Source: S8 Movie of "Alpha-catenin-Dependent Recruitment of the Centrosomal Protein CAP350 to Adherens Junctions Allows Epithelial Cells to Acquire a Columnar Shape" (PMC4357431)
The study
The authors use MDCKII cells (a dog kidney epithelial line) to test what CAP350, a microtubule-binding protein known from the centrosome, does in cell-cell contacts, microtubule organisation and cell shape as epithelial cells polarise.

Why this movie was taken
It is the knockdown member of a set comparing control and CAP350-knockdown cells, each filmed subconfluent and after polarisation. Here the cells were infected with a mix of three lentiviruses carrying shRNAs against CAP350 (partial knockdown) and allowed to polarise for four days, to post-confluence. They carry a tetracycline-inducible Ruby-EB3, induced for 12 h before filming. EB3 binds growing microtubule plus ends, so each bright moving spot (comet) marks a growing end. Single greyscale panel, read here as the Ruby-EB3 channel. One frame every 24 s, 0 to 288 s (clock printed); 13 frames. No scale given for the movie.

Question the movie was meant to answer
In CAP350-knockdown cells given time to polarise, where are the growing microtubule ends, how many are there, and where do they come from?

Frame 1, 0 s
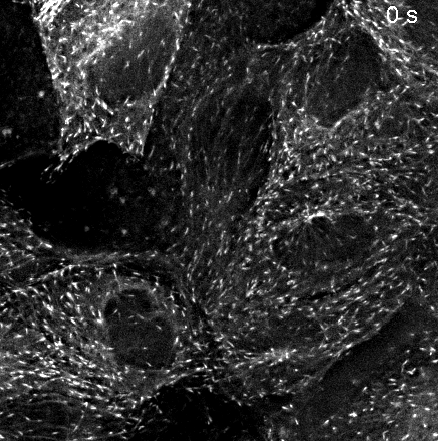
These MDCKII cells form an epithelial sheet whose microtubules grow by adding GTP-tubulin at their plus ends. EB3 binds the freshly added lattice and falls off as it ages, so each Ruby-EB3 comet marks a microtubule growing now; stable or shrinking ones go unseen. In unpolarised cells, most microtubules radiate from the centrosome. In other work, polarising epithelia shift to mostly non-centrosomal microtubules running along the apicobasal axis with minus ends held apically, and some types add a planar network under the apical membrane [PMC10184829]. The experiment asks whether losing part of CAP350 alters that shift.

Here, four days on, growth is abundant. Comets fill the cytoplasm, many as elongated streaks lying in the imaging plane and aligned with neighbours, in sweeping tracks around nuclei and along cell borders. That suggests many microtubules run across the cell rather than vertically, though one optical plane cannot exclude vertical ones. The right-hand cell has a bright focus beside its nucleus with streaks fanning out from it, probably an active centrosome. A looser cluster of comets sits beside the nucleus of the cell below it, and growing ends also crowd one side of the upper-left cell's nucleus; either could hide a centrosome. The large cell in the close-up has only a small juxtanuclear spot. Nearly dark cells probably express little Ruby-EB3, and knockdown may also vary between cells. Growth direction needs later frames.

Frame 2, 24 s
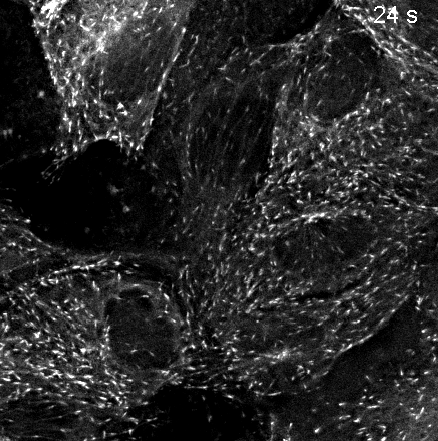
Microtubule ends have kept growing at high density throughout the sheet, and the comet population has turned over while the array kept its layout. EB3 comets in other mammalian cells travel at roughly 0.2–0.4 µm/s, so an end could cover several micrometres in 24 s, or stall and lose its EB3. Comets therefore can't be paired between frames, and growth direction stays unresolved. New comets still follow the same sweeping courses, consistent with ends growing along persistent bundles or repeatedly regrowing along them. More of them now line the upper border of the large lower-left cell, end to end, suggesting growth parallel to that contact.

The bright focus beside one nucleus is less compact and merges with comets along the nuclear edge, but faint streaks still fan from it, so a centrosome remains likely. The lower-left cell's juxtanuclear spot, which I suggested might be a second centrosome, is no longer distinct; it was more likely clustered comets, though a small focal shift could also hide it.

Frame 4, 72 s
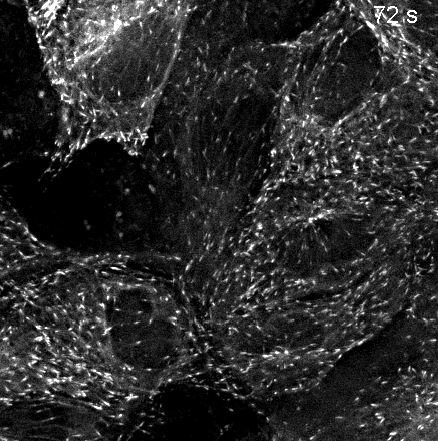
One cell now gives the best evidence so far that a centrosome is still starting microtubules after four days of polarisation. The focus at the edge of its nucleus has stayed in place since the start, and EB3 streaks now fan from it across the nuclear region as a clear aster. Repeated growth from one fixed site fits sustained nucleation or anchoring there, although outward movement can't be followed at 24 s sampling.

This aster accounts for only a small share of the growing ends. The lower-left cell stays densely filled with comets but has no lasting focus in this plane, so its microtubules probably start from dispersed sites or from a centrosome out of focus. A few comets also cross its nuclear area, probably on microtubules passing over or under the nucleus. In the upper-left cell, comets cluster at the lower margin, many pointing across it, consistent with plus ends reaching the cortex. Overall comet density shows no obvious change.

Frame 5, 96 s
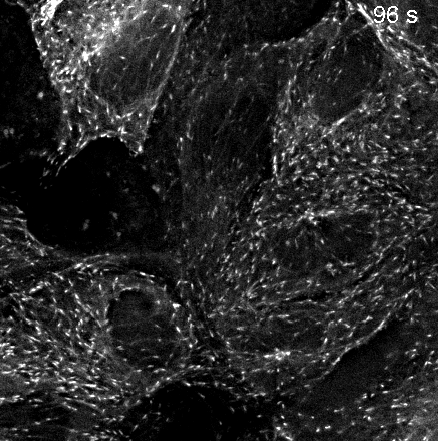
Microtubule ends in the lower-left cell are still growing along shared paths. Comets left of its nucleus form oblique files, several spots in line, running toward the nuclear edge, and others curve around its upper rim. Their overall slant is much as it was at the start, so this looks like a standing arrangement that successive ends follow, probably along bundled microtubules. The files reveal alignment but not polarity, so ends could be heading toward the nucleus or away from it.

The centrosome-like aster in the right-hand cell holds its place, with streaks still fanning over the nuclear region, which supports sustained nucleation or anchoring there. Below it, the cluster beside another nucleus has stayed put since 0 s and is more compact now. It may be a second centrosome, though it lacks a clear aster. Most ends remain far from either focus.

At the lower margin of the upper-left cell, the clump of comets seen near one corner at 72 s has gone, so those ends have probably paused or begun shrinking and lost EB3. Comets still line the rest of that border, and the border itself has drawn slightly inward.

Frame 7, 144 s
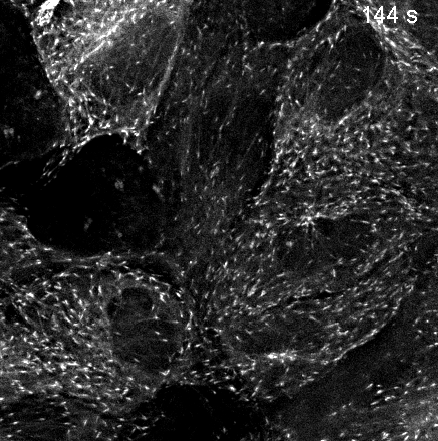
The microtubule array keeps renewing its growing ends without changing its layout, and a second organising site now looks more likely. Beside the nucleus of the lower right-hand cell, the EB3 cluster has persisted, and at 120 s short streaks radiated from it. By 144 s it lies stretched along the nuclear edge. That raises the case for a second active centrosome, though ends crowding a perinuclear bundle could look similar. In the cell above, the aster has stayed in place: its focus was bright and tight at 120 s with streaks over the nucleus, and they fan clearly again now, so output from this site has been steady.

The lower-left cell still grows most of its ends away from any visible focus. Individual files have changed membership, but the ends left of its nucleus keep the same oblique slant and those below stay aligned, so the underlying tracks probably persist while comets come and go. Separate comets over its nucleus show ends extending above or beneath it.

The upper-left cell is slowly drawing in its lower margin, which has moved toward its nucleus since the start with comets still lining it. The cell is probably being pulled or is contracting there, or its neighbour is pushing in, so fewer comets at the old position need not mean less growth.

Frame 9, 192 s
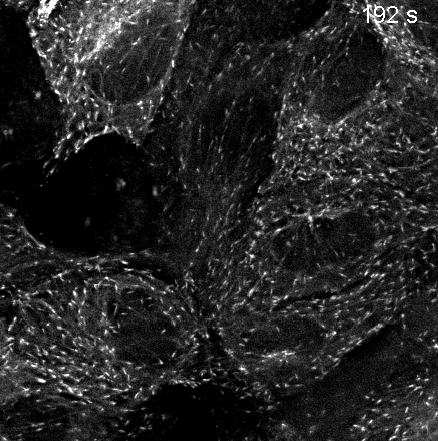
Growing ends in the lower-left cell still follow the same ordered courses. At its upper contact, comets joined into an almost continuous arc at 168 s and lie in a few roughly parallel tracks by 192 s, supporting repeated growth along bundles beside that border. Below and left of the nucleus, ends keep the oblique and roughly parallel paths they have had since the start. Individual ends have turned over, but these paths have lasted minutes. The cell still shows no fixed focus, so where these microtubules start remains open.

In the right-hand cell, the centrosome-like focus remains at the nuclear edge, with streaks along the nucleus and across it. The cluster in the cell below has stayed in place but drawn out along its nuclear edge, without the radiating streaks of 120 s. A perinuclear bundle and a centrosome whose microtubules mostly run along the nucleus both remain possible.

The upper-left cell is changing shape while its microtubules keep growing. Its lower margin has moved further toward its nucleus, most at the corner beside the central cell, while its far border has edged outward against a dark neighbour. Comets still line both borders, so growing ends keep reaching a cortex that is itself moving.

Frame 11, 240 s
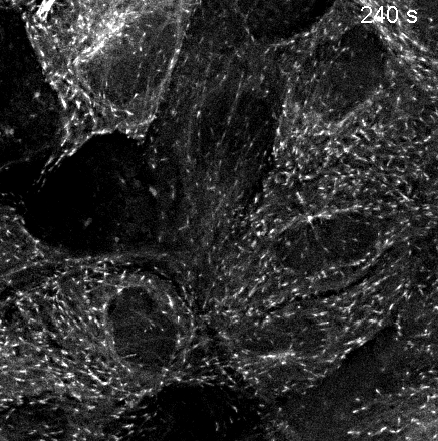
The centrosome-like site in the right-hand cell is still sending out microtubules, now in several directions. Its bright point stayed at the same spot at 216 s, with extra EB3 signal streaming along the nuclear edge, and at 240 s streaks run both ways along that edge and down across the nuclear region. A focus that holds one position while its comets turn over fits a fixed nucleating or anchoring site better than a chance crowd of ends.

In the lower-left cell, growing ends curve around a sharply outlined nucleus, while oblique files remain to its left. The nucleus probably came into better focus, so this needn't mean microtubules reorganised around it. The track along the upper contact is more broken than at 192 s, yet comets still follow it. No focus has appeared there.

The cluster in the lower right-hand cell gathered into a more compact point with short streaks at 216 s and is elongated again at 240 s. Its return to the same place keeps a second centrosome possible, although a perinuclear bundle could also brighten and spread. The upper-left cell's lower margin continues to draw inward. Overall, growth remains dense and mostly away from visible foci.

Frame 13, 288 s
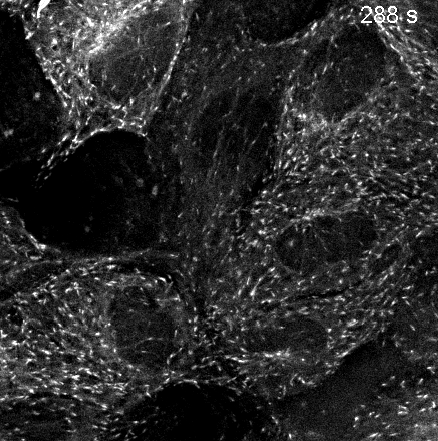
Microtubules in the right-hand cell are still growing from the same place beside the nucleus. The EB3 focus was compact at 264 s and by 288 s has loosened into a patch along the nuclear edge, yet fine streaks still fan from it across the nuclear region. Lasting nearly five minutes while its comets turn over, this site is very probably a centrosome. One spot over the same nucleus has stayed put since 0 s, so it is probably not an end growing in this plane; it is more likely an aggregate or other fixed structure.

In the lower-left cell, dense growth continues without a fixed focus, and ends still follow the upper contact, brightest where it bends. The cluster in the lower right-hand cell remains in place and elongated, leaving its nature unresolved.

The upper-left cell has now drawn in the corner of its lower margin by roughly a third of its nucleus's width since the start, while its far border has advanced over or against a dark neighbour. Contacts in this four-day sheet are therefore still shifting within minutes, and growing ends continue to line them.

These partly depleted cells thus combine at least one active centrosome with abundant growth of unknown origin elsewhere. Attributing that pattern to CAP350 loss requires the polarised control.

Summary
These post-confluent, partly CAP350-depleted MDCKII cells keep a dense microtubule array whose growing plus ends turn over while its layout lasts. Ruby-EB3 binds freshly added lattice, so comets report current growth only. From 0 to 288 s, ends fill the cytoplasm of expressing cells, many lying in the imaging plane and aligned around nuclei and along borders.

One right-hand cell keeps a focus at the same point of its nuclear edge throughout, with streaks fanning over the nucleus, so it is very probably a centrosome. A cluster beside the nucleus below also keeps its place from 0 s. It showed short radiating streaks at 120 and 216 s and was otherwise mostly elongated along the nucleus, so it may be a second centrosome or a perinuclear bundle.

The lower-left cell shows no lasting focus. Its ends keep the same oblique courses throughout and followed its upper contact most continuously at 168–192 s. The upper-left cell steadily draws in its lower margin, by about a third of a nuclear width at one corner, while ends continue to line it.

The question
Largely answered for where and how many, only partly for the source. Where: growing ends occupy most of the cytoplasm, borders and nuclear surroundings, with many microtubules running in the plane (all frames). In the polarised control movie, cells are much smaller and more tightly packed, and comets concentrate along cell outlines. How many: about 1,140–1,300 bright comets are detected per frame, with no sustained fall. The same count in the polarised control gives about 850–1,090, spread over more than twice as many cells, so each knockdown cell shows far more growing ends in this plane. Expression, focus and display differ between the movies, and neither has a scale, although comets are of similar size in both. Where from: one cell grows microtubules from a very probable centrosome, and another may. Lasting asters of this kind also appear in the subconfluent control, but I found no clear one in the polarised control. Most other ends have no visible origin; 24 s sampling prevents tracking them back, and one plane could miss centrosomes. Broad cells, in-plane growth throughout the cytoplasm and a persisting aster resemble unpolarised cells, which fits CAP350 loss impairing the shift to the polarised array. This is one field per condition, so it is support rather than proof.

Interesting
1. Parallel comets repeatedly point out from the upper-left cell's lower corner, along or over its dark neighbour (0–288 s). Microtubules may be growing into a thin protrusion that overlaps that neighbour. I am moderately sure of the repeated growth and less sure of the protrusion. A membrane marker in mosaic cells, with z-stacks, would test it.

2. The upper-left cell changes shape in under five minutes: its lower margin draws toward the nucleus while its far border advances against another dark neighbour. The cell may be contracting or being pulled, or the neighbour may be spreading. I am confident of the movement and unsure of its cause. Nothing here links it to CAP350; longer films of control and knockdown sheets with a junction marker would show whether contacts are less stable.

3. The central, dimmer cell keeps long streaks aligned over its nuclear region (0–288 s). They probably reflect a lasting planar mesh above or below the nucleus. I am moderately sure; fast z-stacks would give its height and polarity.

